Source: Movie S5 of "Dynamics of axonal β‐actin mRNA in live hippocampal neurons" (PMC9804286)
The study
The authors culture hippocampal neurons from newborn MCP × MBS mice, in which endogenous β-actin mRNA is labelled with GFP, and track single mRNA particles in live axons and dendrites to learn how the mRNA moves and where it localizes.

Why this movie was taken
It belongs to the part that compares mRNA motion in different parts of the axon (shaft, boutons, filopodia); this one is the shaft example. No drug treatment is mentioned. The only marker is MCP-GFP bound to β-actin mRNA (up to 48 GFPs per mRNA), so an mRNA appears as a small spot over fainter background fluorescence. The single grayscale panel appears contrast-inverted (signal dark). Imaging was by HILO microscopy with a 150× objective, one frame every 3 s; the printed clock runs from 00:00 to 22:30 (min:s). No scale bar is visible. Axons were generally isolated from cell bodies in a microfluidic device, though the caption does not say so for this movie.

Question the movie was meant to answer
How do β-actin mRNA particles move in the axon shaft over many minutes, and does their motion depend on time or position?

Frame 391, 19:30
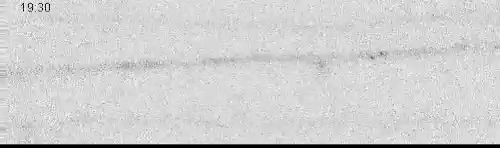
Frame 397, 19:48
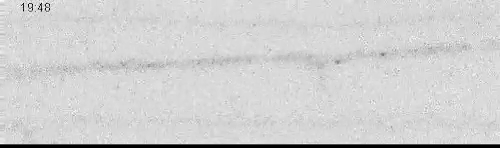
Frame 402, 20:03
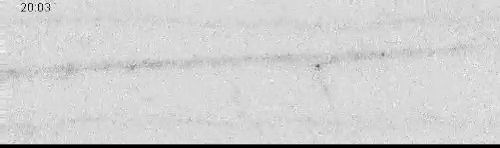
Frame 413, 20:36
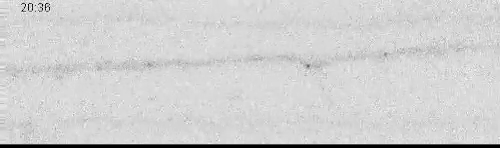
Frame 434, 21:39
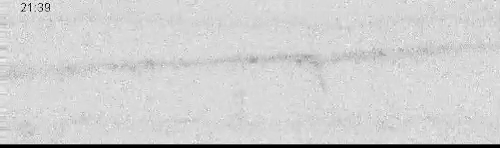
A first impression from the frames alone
The middle 'axon' could be two neurites running together, with each mRNA in its own one. Seen: the first particle stays on the midline past the swelling, while the second runs along one edge, swings about 0.9 µm off the midline and follows an oblique band of diffuse signal before rejoining the shaft. That band leaves the shaft at a shallow angle in several frames (10:15, 12:12, 14:45), and the shaft signal often looks thin or interrupted just beyond it. Established: single hippocampal axons are often well under 1 µm wide, and axons in microfluidic channels commonly bundle. Inference: two apposed neurites would explain passing without interaction, separate lateral tracks and opposite directions. They would also weaken the claim of two-way transport within one axon.

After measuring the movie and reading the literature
Two mRNAs keep different sides of one shaft
In one film, two labelled mRNA particles used different sides of the same glowing nerve fibre, about half a micrometre apart; a side branch explains the largest detour, and fits of the fibre's shape give no consistent sign of two fibres, though two lying side by side cannot be ruled out.

What cannot be tested comes first. Nothing in this movie labels membranes or single cells, so one thick axon and two attached neurites can be compared only by shape, and P2 passed once.

The reader proposed two neurites because two β-actin mRNAs use different parts of the middle shaft. The separation is real. P1 moves right and lingers slightly above the midline; P2 moves left below it, by about 0.3-0.4 µm either side of the swelling and almost 1 µm at it. Only 1 of 348 P1 shaft positions reaches P2's smallest offset. Fit error is about 0.01 µm and drift at most about 0.05 µm. The spots merge in frames 387-390, so who is who is inferred.

The 'oblique band' is a flank of a triangular base with a thin process below it in 4 of 4 time windows. Figure 2A outlines it as a branch, and the text reports slowing near a filopodium base. P2's large swing is a visit there. The reported thinning beyond it is absent from averages.

Does the shaft contain two tubes? Left of the swelling two tubes were best in 0 of 27 fits, although synthetic thin second tubes were detected in 26 of 27. The winner needs an off-centre glow, but an unrelated neurite needs it too (31 of 36) and single spots are skewed the same way. Against this, two tubes beat a strictly concentric model in 9 of 9 fits just left of the swelling, and were best in 11 of 18 just right of it; removing frames with P1 there leaves 4 of 9. P2 also rides the half-brightness edge, its spot is wider, and near x 330 the signal divides in a way that fits two fibres or one stretched shaft. A broad or defocused second neurite stays possible.

Seen: lateral separation of two particles in one shaft, and a branch base. Untested: why. I favour one axon with a branch base (about 65%) over two neurites (about 28%). Both are ordinary: cultured axons frequently bundle and branch points enlarge with split microtubules. RNA granules move both ways in labelled axon terminals elsewhere, so two neurites here would not overturn two-way transport generally. What is left beyond the source paper is a measured offset in one shaft. Figure S2 could not be displayed. Sparse membrane labelling or electron microscopy would decide.

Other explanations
1. Two apposed neurites, one mRNA in each. About 28%. For: separation on both sides of the swelling; fitted diameter 0.9-1.2 µm, thick for a hippocampal axon (background knowledge, not checked); at x 328-332 an upper plateau and lower ridge have fitted areas 66+85 and 63+81, close to the shaft total; 4 of 9 P1-free fits right of the swelling; P2's spot is wider (sigma 1.35-1.63 vs about 1.15 px), which could mean another depth. Against: 0 of 27 left fits, where P2 still runs at the edge; no persistent clear valley between two centrelines (a 1-2 count dip in some windows). Limits: a second neurite that is broad, faint or out of focus could hide in the glow, and the synthetic controls covered thin in-focus ones only. One shaft pulled into a tent would also conserve signal.

2. Drift, focus or fitting error makes the lanes. Under 5%. Error 0.1 px and drift <=0.5 px against a 4-5 px gap; skew of P2's spot could bias a fraction of a pixel (estimate).

3. Identity swap at frames 387-390. A few per cent, not excluded. P1's offset is alike before and after (-0.66 and -0.80 px). A swap would favour one shared tube.

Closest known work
Nearest: PMC9804286 (opened; source): same tracks and branch base. Left over here: the measured lateral separation and the one-versus-two-tube test, in one shaft.
PMC5563073 (opened, passages): RNA granules move both ways in labelled retinal axon terminals and dock at bases of new branches; differs in species and has no lateral lanes in the passages read.
PMC9406316 (opened, passages): cryo-ET; axon branch points enlarged with microtubules split unequally, and cultured axons frequently bundle; no mRNA tracking.
PMC5478281 (opened, passages): axon shafts zipper and form triangular loops; olfactory axons about 200 nm; no cargo tracking.
PMC7105375 (opened, passages): hippocampal axon diameter by STED; passages gave no absolute value.
Searches returned no paper using lateral mRNA position to tell one axon from a bundle; six short searches are not proof of absence.

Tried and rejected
- Symmetric-spot fits gave a lower component at about +2.7 to +3.2 px on the left, near P2's lane: rejected, since the skew is also in single spots and the control neurite.
- My first report called the winning model a 'single shaft plus glow' without saying the glow was allowed off-centre, which might absorb a second neurite. Rerun with a concentric model and synthetic controls.
- First-report statement that P1 and P2 share a lateral range near x 374: withdrawn. Only 1 of 348 P1 points (frame 347) reaches P2's offsets. The count '7 of 191' was wrong: 7 of 293 P1 points at x>345 exceed 0.25.
- Two tubes at x 345-400 (11 of 18): weakened to 4 of 9 after excluding frames with P1 there.
- Deconvolution shows a tent with a brighter lower border, not two clean tubes.
- Automatic tracking joined P1 to P2; split by hand-set rules.
- S7 as single-axon control: too sparse.

